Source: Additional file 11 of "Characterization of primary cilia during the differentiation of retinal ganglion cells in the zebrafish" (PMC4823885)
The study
The authors follow primary cilia in the developing zebrafish retina and test their role by injecting splice-blocking morpholinos (MOs) against elipsa and ift88, two genes needed to build and maintain cilia.

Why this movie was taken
To compare several retinal cell types in live SoFa1 triple-transgenic embryos. Magenta: atoh7:gap-RFP, membrane label (retinal ganglion, amacrine and horizontal cells, cone photoreceptors). Green: ptf1a:cytGFP, cytoplasmic (amacrine and horizontal cells). Cyan: crx:gap-CFP, membrane label (cone photoreceptors and bipolar cells). By the printed labels, left is control MO and right is elipsa-SP/ift88-SP MOs; the written caption gives the opposite sides. Top: a strip of ventro-nasal retina, apical side at left. Bottom: fluorescence intensity (arbitrary units) along about 100 µm from apical to basal. The two intensity axes have different scales. Confocal imaging started from 30 hours post-fertilization, 10 min per frame; no clock is printed, so exact ages are unsure.

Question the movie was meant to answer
When and where across the retina does each reporter signal appear, and does this differ between the two treatments?

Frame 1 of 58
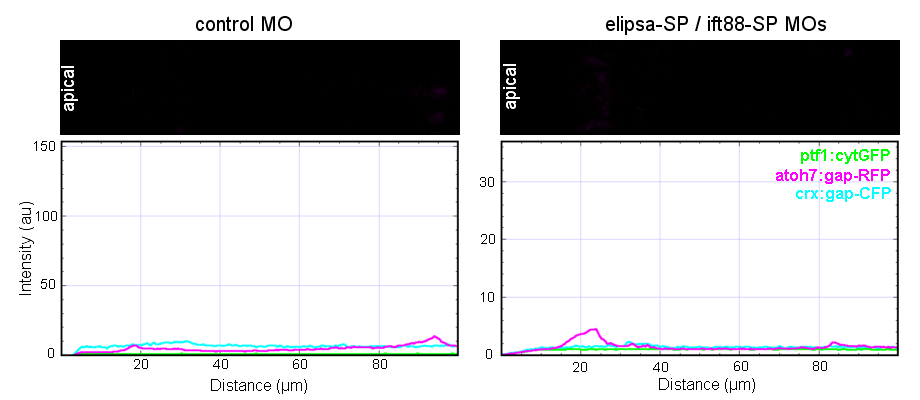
The embryonic retina is still a nearly unlabelled neuroepithelium, probably mostly progenitors, with at most traces of the atoh7 lineage. From other work, retinal progenitors span the tissue from apical to basal surface and divide apically. Cells switch on atoh7 around their last divisions, and the newborn ganglion cells, the earliest neurons, move their somata basally while keeping an apical process that bears a primary cilium. ptf1a then marks future amacrine and horizontal cells, and crx marks photoreceptor and bipolar lineages. The experiment asks whether impairing cilia through elipsa and ift88 shifts when or where these lineages appear.

In the retina labelled control, atoh7:gap-RFP forms a weak basal peak near 94 µm, about 13 units, with a slight apical rise near 18 µm. The basal peak comes from two specks only about 3 µm across, too small for somata, so they may be process endings or autofluorescent material rather than ganglion cells in place. In the retina labelled morphant, the main peak in this channel is near 24 µm and only about 4 units. It is a row of specks and short arcs lying apical to a faint crx line near 32 µm that probably marks the retina's apical edge. The row is therefore probably outside the neural retina, perhaps in the pigment epithelium, rather than newly specified cells. ptf1a and crx traces are low and almost flat in both, probably background.

No difference in retinal differentiation can be read yet: the axes differ about fourfold, embryo staging is unknown, and the caption reverses the sides.

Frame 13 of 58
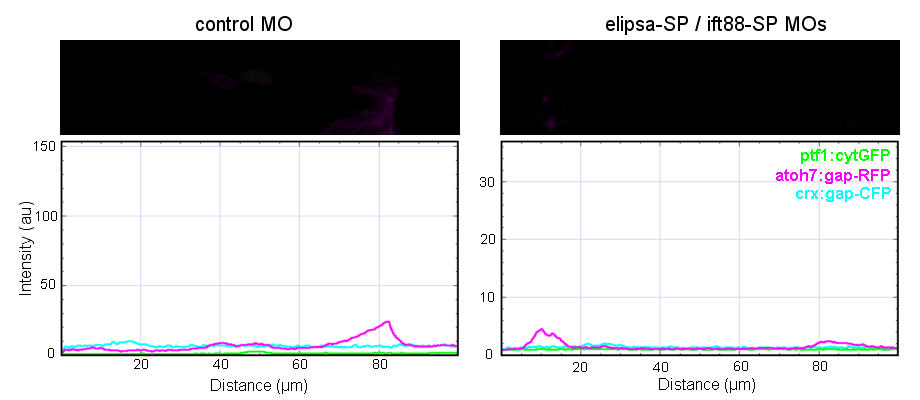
Over about two hours, the labelled control retina begins to build its ganglion cell layer. The initial basal specks vanish within ten minutes. From about one hour, two neighbouring atoh7 cells that taper apically brighten at the basal surface, and the signal grows to about 24 units near 82 µm. Its sharp basal edge and graded apical side fit young ganglion cells gathering there, probably with apical processes still attached, through both arrival of cells and reporter build-up. Fainter atoh7-positive cells appear at mid-depth. One lights up near 43 µm, moves basally to about 48 µm although the basal edge drifts apically, and about 50 minutes after its first atoh7 signal gains a trace of ptf1a:cytGFP. It is perhaps the first amacrine or horizontal precursor, and the order fits other work, in which most such neurons arise from cells already expressing atoh7 (PMC4529032).

The labelled morphant retina lags, with only a broad basal atoh7 rise of about 2 units, barely above earlier fluctuations, in a faint cell-sized patch. Its row of apical specks slides from 24 to 10 µm without growing, while the crx line moves only about 5 µm and the basal signal about 2 µm. The specks therefore shift relative to the retina, as expected of material outside it. In the control, by contrast, the crx hump and basal edge move apically together by 12-14 µm, so there whole-tissue drift is likelier. crx shows no clear onset.

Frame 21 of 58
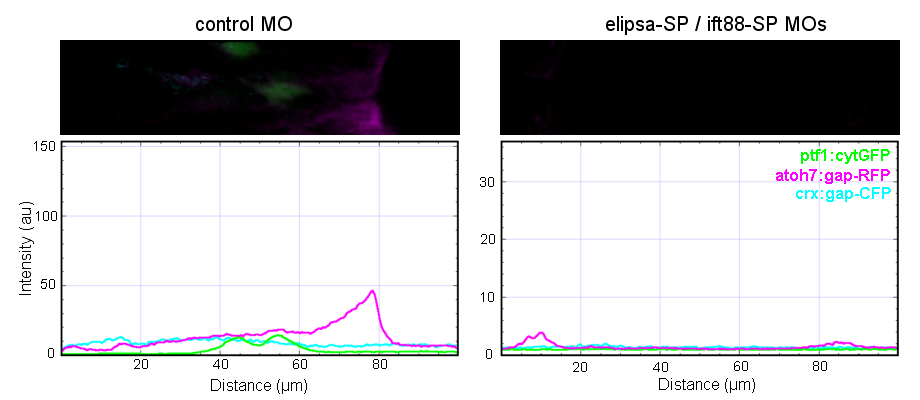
Over about 80 minutes, the labelled control retina adds inhibitory neuron precursors to its growing ganglion cell layer. The suspected ptf1a cell is now clear: its cytGFP strengthens steadily as the soma moves from about 48 to 55 µm. A second ptf1a cell appears near 38 µm and reaches about 44 µm. Both move basally while the ganglion cell edge shifts apically, from 82 to 78 µm, so drift alone cannot explain their movement. The first cell is spindle-shaped, then more angular, as expected of a migrating precursor; amacrine or horizontal fate is still open.

atoh7:gap-RFP roughly doubles basally, to about 46 units with fluctuations, and outlines neighbouring ganglion cell bodies that taper apically, probably as reporter accumulates. Late in the interval, crx:gap-CFP rises faintly across the apical half, perhaps the first photoreceptor or bipolar precursors.

The labelled morphant retina barely changes: its weak atoh7 peaks persist, without ptf1a or crx onset. This extends the apparent lag, but does not separate delay from failed differentiation or younger staging.

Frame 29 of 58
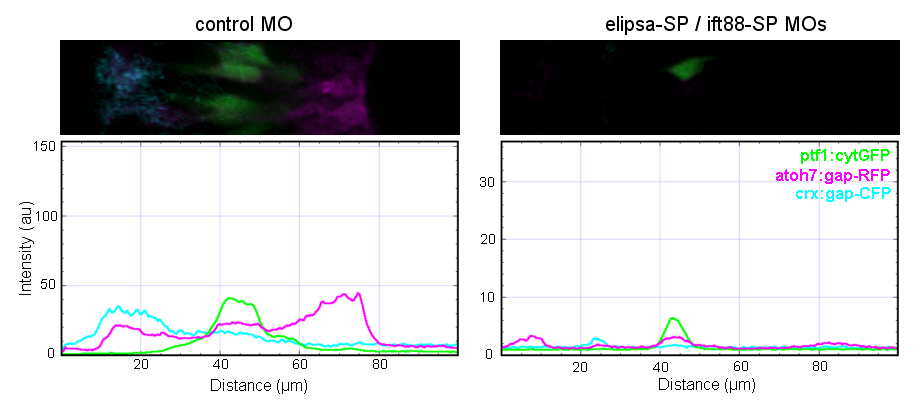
The labelled control retina is now sorting into bands. Near the apical surface, crx:gap-CFP climbs steadily from about 12 to 35 units, and a separate atoh7:gap-RFP peak of about 21 units emerges with it near 14 µm. This overlap fits young cone photoreceptors, although intermingled lineages could also produce it. At mid-depth, ptf1a:cytGFP triples to about 41 units as more spindle-shaped precursors appear and cluster near 42-48 µm. The leading precursor seems to retreat apically from about 55 µm, farther than the 3 µm basal edge shift; horizontal cells elsewhere reverse this way, but crowding makes its identity uncertain. Basally, the ganglion cell band broadens without brightening.

The labelled morphant retina now gains one ptf1a cell near 43 µm. Weak atoh7 precedes its cytGFP, which reaches about 6 units, roughly two hours after the control's first trace. This favours delay over outright failure for this lineage, though younger staging remains possible. Its basal atoh7 stays weak, and crx shows no convincing onset.

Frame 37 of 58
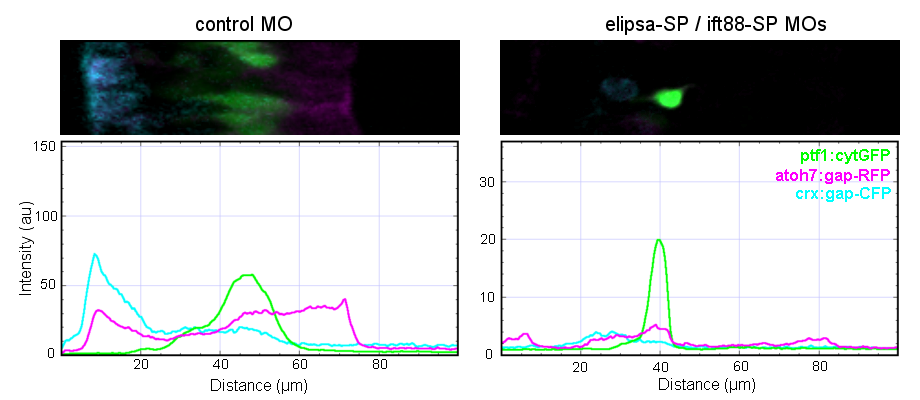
The labelled control retina is consolidating its bands. Its crx:gap-CFP doubles to about 73 units and condenses into a steep apical peak near 8 µm, with atoh7:gap-RFP also rising to about 32 there. This fits young cones packing along the apical surface, although both tissue edges shift apically by about 5 µm, so sharpening is better evidence than position. ptf1a:cytGFP rises to about 58 units as new faint cells join behind the brighter ones. The centre of its bright part moves from about 44 to 47 µm, against that drift, into the apical side of the ganglion cell band, as expected of amacrine precursors. The earlier apical retreat therefore did not represent the population.

In the labelled morphant retina, the first ptf1a cell triples to about 20 units and becomes compact, keeping thin processes, and a second, much fainter ptf1a cell appears beside it. Late on, a crx-outlined cell that also carries weak atoh7 appears against the first ptf1a cell near 34 µm, roughly 2.5 hours after the control's first faint rise. Within about half an hour it rounds up apically near 28 µm, at about 4 units, so it is heading toward the photoreceptor side. The order ptf1a then crx is preserved, supporting delay, while basal atoh7 stays weak. Staging differences remain possible.

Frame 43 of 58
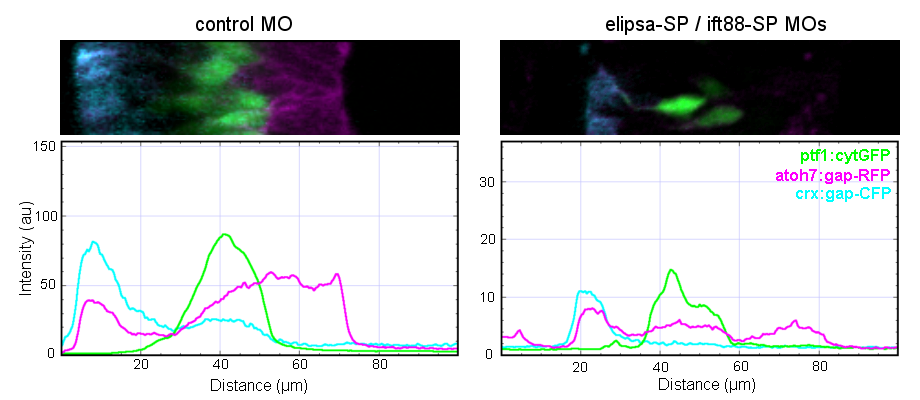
The labelled control retina is separating its inhibitory neurons from its ganglion cells. A faint ptf1a cell leaves the crx band near 22 µm and travels basally to about 38 µm, joining the main cluster. ptf1a:cytGFP stays near 58 units, then climbs to 87 in the last 20 minutes. Its centre shifts apically from 47 to 41 µm while the ganglion cell edge moves only about 2 µm, and a sharper border with atoh7-positive ganglion cells appears. Newcomers probably explain much of this shift, so my earlier basal advance was temporary. crx plateaus near 80-90; its small mid-depth hump may be GFP bleed-through.

The labelled morphant retina now accelerates. A second ptf1a cell passes the first to reach about 54 µm, a third appears faintly, and the first turns spindle-shaped with an apical process. The ptf1a peak falls because signal spreads among cells. crx rises to about 11 units and atoh7 to 8 together near 21 µm, fitting young cones lining the apical surface. Delayed patterning is therefore favoured over failure, though basal atoh7 reaches only 6.

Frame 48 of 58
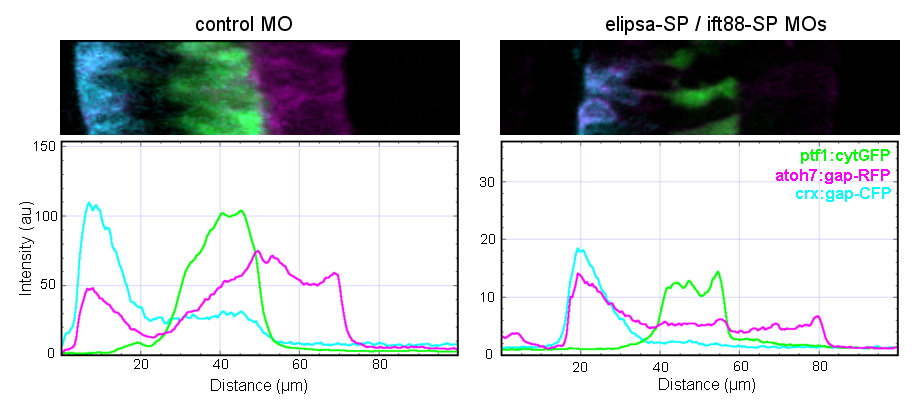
The labelled control retina turns its inhibitory precursors from a scattered cluster into a continuous band. ptf1a:cytGFP rises from about 87 to 108 units in 20 minutes, then levels off and broadens across 40-46 µm as fainter cells fill gaps apically. Its ragged basal front straightens against the ganglion cells near 50 µm while the basal edge stays near 70. atoh7:gap-RFP rises to about 75 at this border, perhaps from neurites of a nascent inner plexiform layer. crx:gap-CFP climbs again, to about 110, so its earlier plateau was only a pause.

In the labelled morphant retina, crx rises to 18-20 and apical atoh7 to about 14, outlining plump presumptive cones. ptf1a cells still form separate somata, spreading basally to about 58 µm without clear brightening. Basal atoh7 stays near 6, about half its apical signal, whereas the control's basal band was stronger even as its cones appeared. A uniform delay therefore fits less well: ganglion cells look disproportionately sparse, though this narrow strip may be unrepresentative.

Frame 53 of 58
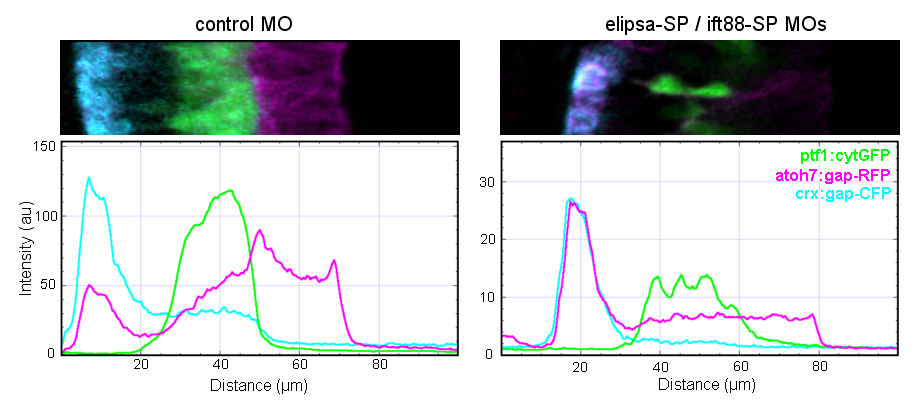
The labelled control retina is now refining bands it has already laid down. ptf1a:cytGFP creeps from about 104 to 118 units, more slowly than before; this could mean fewer arriving precursors or slower reporter build-up. crx:gap-CFP still climbs to about 127. In the ganglion cell layer, atoh7:gap-RFP sharpens into two ridges, about 90 units at the amacrine border and 68 at the basal edge, with a lower plateau between. This supports membrane-rich neurites gathering in a nascent inner plexiform layer on one side and probably axons on the other.

In the labelled morphant retina, presumptive cones assemble into a tighter apical row: their crx rises to about 27 and atoh7 nearly doubles to 26, as outlined cells round up. Two neighbouring ptf1a cells become distinct somata as the apical one shifts from about 45 to 39 µm; drift explains part of this. The ptf1a peak reaches 25 units mid-interval and falls back mainly because these cells overlap in depth and then separate: the total ptf1a signal rises by about a third and largely stays up. A bright atoh7 patch flares near 66 µm, reaches the basal edge ten minutes later and is then gone, perhaps a cell or debris passing through the plane. Basal atoh7 otherwise remains 6-7, now a quarter of the apical signal, further weakening a uniform delay.

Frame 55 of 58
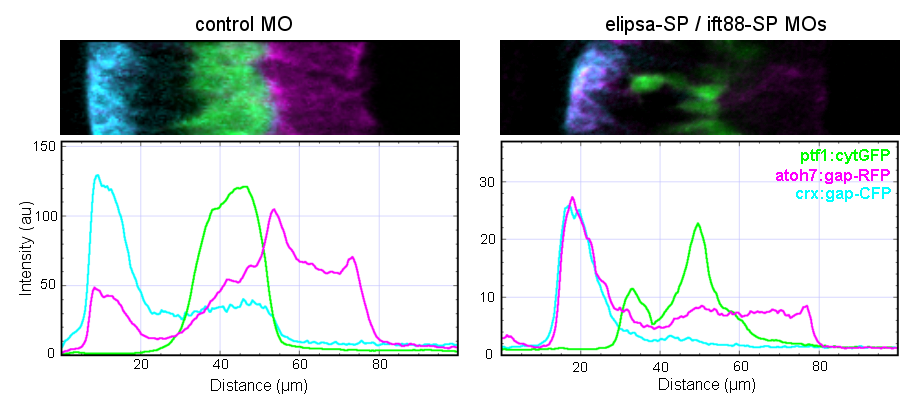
The labelled morphant retina is separating its few inhibitory precursors into two depths. The apical ptf1a cell keeps moving toward the presumptive cones, from about 39 to 36 to 33 µm, while the cone peak stays near 18 µm and the basal edge shifts only 1-2 µm. Drift therefore explains little of this step. Its soma first rounds up, with several short processes, then stretches with a thin link toward its former neighbours. Horizontal cell precursors elsewhere turn back apically in a multipolar state (PMC4529032), so it may be one. However, about 18 µm/h is far faster than the few µm/h tracked there, so a soma jump along a process or another fate remains possible. The other ptf1a cells gather near 50 µm, raising that peak from about 14 to 23 units, probably as amacrine precursors. Apical crx and atoh7 pause near 26, and basal atoh7 stays around 7-8.

The labelled control retina holds its layers: all bands shift basally together by 2-4 µm, largely drift, while ptf1a and apical crx plateau. At the amacrine border, atoh7 climbs steadily from 90 to 105, further supporting neurite accumulation there. crx at that border also rises, from about 25 to 34 units, without a matching ptf1a rise, so bipolar cell membranes may be gathering there too.

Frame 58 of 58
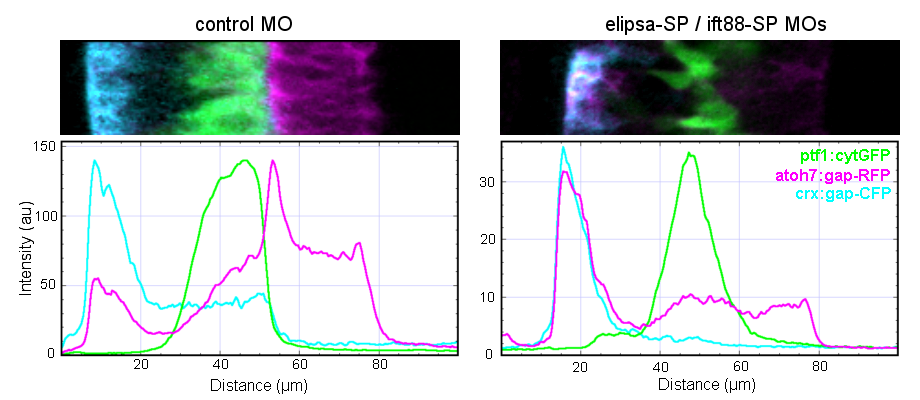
The labelled morphant retina now gathers its inhibitory precursors into a more continuous band. Several angular ptf1a cells, some with apical processes, crowd near 47 µm and raise that peak from about 23 to 35 units, through newcomers and perhaps reporter build-up. The apical ptf1a cell reaches the cones near 29 µm, then fades, probably by leaving the imaged plane, so its horizontal fate stays unproven. Presumptive cones resume maturing, with crx near 36 and atoh7 near 32.

The labelled control retina keeps its layers. Its ptf1a rises to about 140 before levelling, so its earlier plateau was a pause. atoh7 at the amacrine border reaches 140, outpacing the neighbouring ganglion cell band, as expected of neurites collecting there. crx now forms a small shoulder of about 44 units at the same border, on the basal side of the ptf1a peak, so GFP bleed-through alone does not explain it. Bipolar axons elsewhere form a plexus at just this interface once the border is sharp (PMC4529032), so it may be that plexus.

The morphant's crx and ptf1a now roughly match the control's near frame 29, a gap near five hours, whereas their onsets lagged by only two to three. Basal atoh7 is only 10, matching the control at about one hour. A fixed delay therefore does not fit: the bands also fill more slowly, and the ganglion cell signal is disproportionately weak, although staging, uncalibrated brightness and the reversed caption limit attribution to cilia.

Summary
The retina builds its layers as newborn neurons leave the progenitor neuroepithelium and settle at type-specific depths. In the labelled control, a ganglion cell band grew at the basal surface from about 1 h. A mid-depth atoh7 cell added a trace of ptf1a around 2 h, and by 3 h 20 min two spindle-shaped precursors had moved basally. crx rose faintly at about 3 h and, with atoh7, formed an apical band of presumptive cones by 4 h 40 min. From 7 h the ptf1a cells sharpened their border with the ganglion cells and became a continuous band, while atoh7, and later crx, concentrated at that border.

The labelled morphant stayed almost unlabelled, apart from specks that lie apical to the retina, until one ptf1a cell appeared at about 4 h. A crx-outlined cell followed at about 5 h 30 min and an apical cone row from 7 h. By 9 h 30 min its ptf1a cells crowded at mid-depth, but its basal atoh7 remained weak. Brightness reflects both cell number and reporter build-up, so it does not count cells.

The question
The movie answers this partly. Where signals appear is clear in both retinas: crx with atoh7 apically, ptf1a at mid-depth, atoh7 basally (frames 43-58). The sustained onset order in the control is basal atoh7, ptf1a, then crx (frames 7-21). In the labelled morphant, ptf1a appears about 2 h 10 min later and crx about 2.5 h later, in the same order (frames 25-37). Brightness then falls further behind: crx and ptf1a at frame 58 match the control nearly five hours earlier, and basal atoh7, about 10 units, matches it at about 1 h. This favours later onset, slower filling and a disproportionately weak ganglion cell signal over one fixed delay. It cannot prove a cilia effect: one narrow strip per treatment, uncertain staging and uncalibrated brightness limit it, and the caption's reversed sides would invert the comparison. The times are nominal. ptf1a RNA elsewhere first appears at about 35 hpf, with GFP a few hours later (PMC2746205), so the control's ptf1a at a nominal 32 hpf suggests that the retinas are older than the count from 30 hpf implies.

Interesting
1. Within the labelled morphant, atoh7 is about three times stronger in presumptive cones than basally, while the control shows the reverse (frame 58). Ganglion cell production may be selectively reduced, or their differentiation especially late. Moderately sure of the imbalance, as it is internal to each retina; unsure of cause. Test: longer imaging of stage-matched mutants, ganglion cell and cone counts, cell death staining, and cilia rescue.

2. Control atoh7 roughly doubles at the amacrine border between frames 48 and 58, outpacing the ganglion cell band, and crx there rises from about 20 to 39 while ptf1a barely changes. Ganglion or amacrine neurites, and then perhaps bipolar axons, probably gather there as a nascent inner plexiform layer, as described elsewhere (PMC4529032); fairly sure of the atoh7 part, less of the crx part. Test: mosaic labelling of single ganglion, amacrine and bipolar cells, with synaptic markers.

3. One morphant ptf1a cell moves apically from about 39 to 29 µm while others gather basally (frames 53-58). It may be a horizontal precursor, implying that this turn tolerates impaired cilia; low confidence, since it fades and moves much faster than horizontal precursors tracked elsewhere. Test: volumetric tracking, a horizontal cell marker, and cilia labelling in that cell.

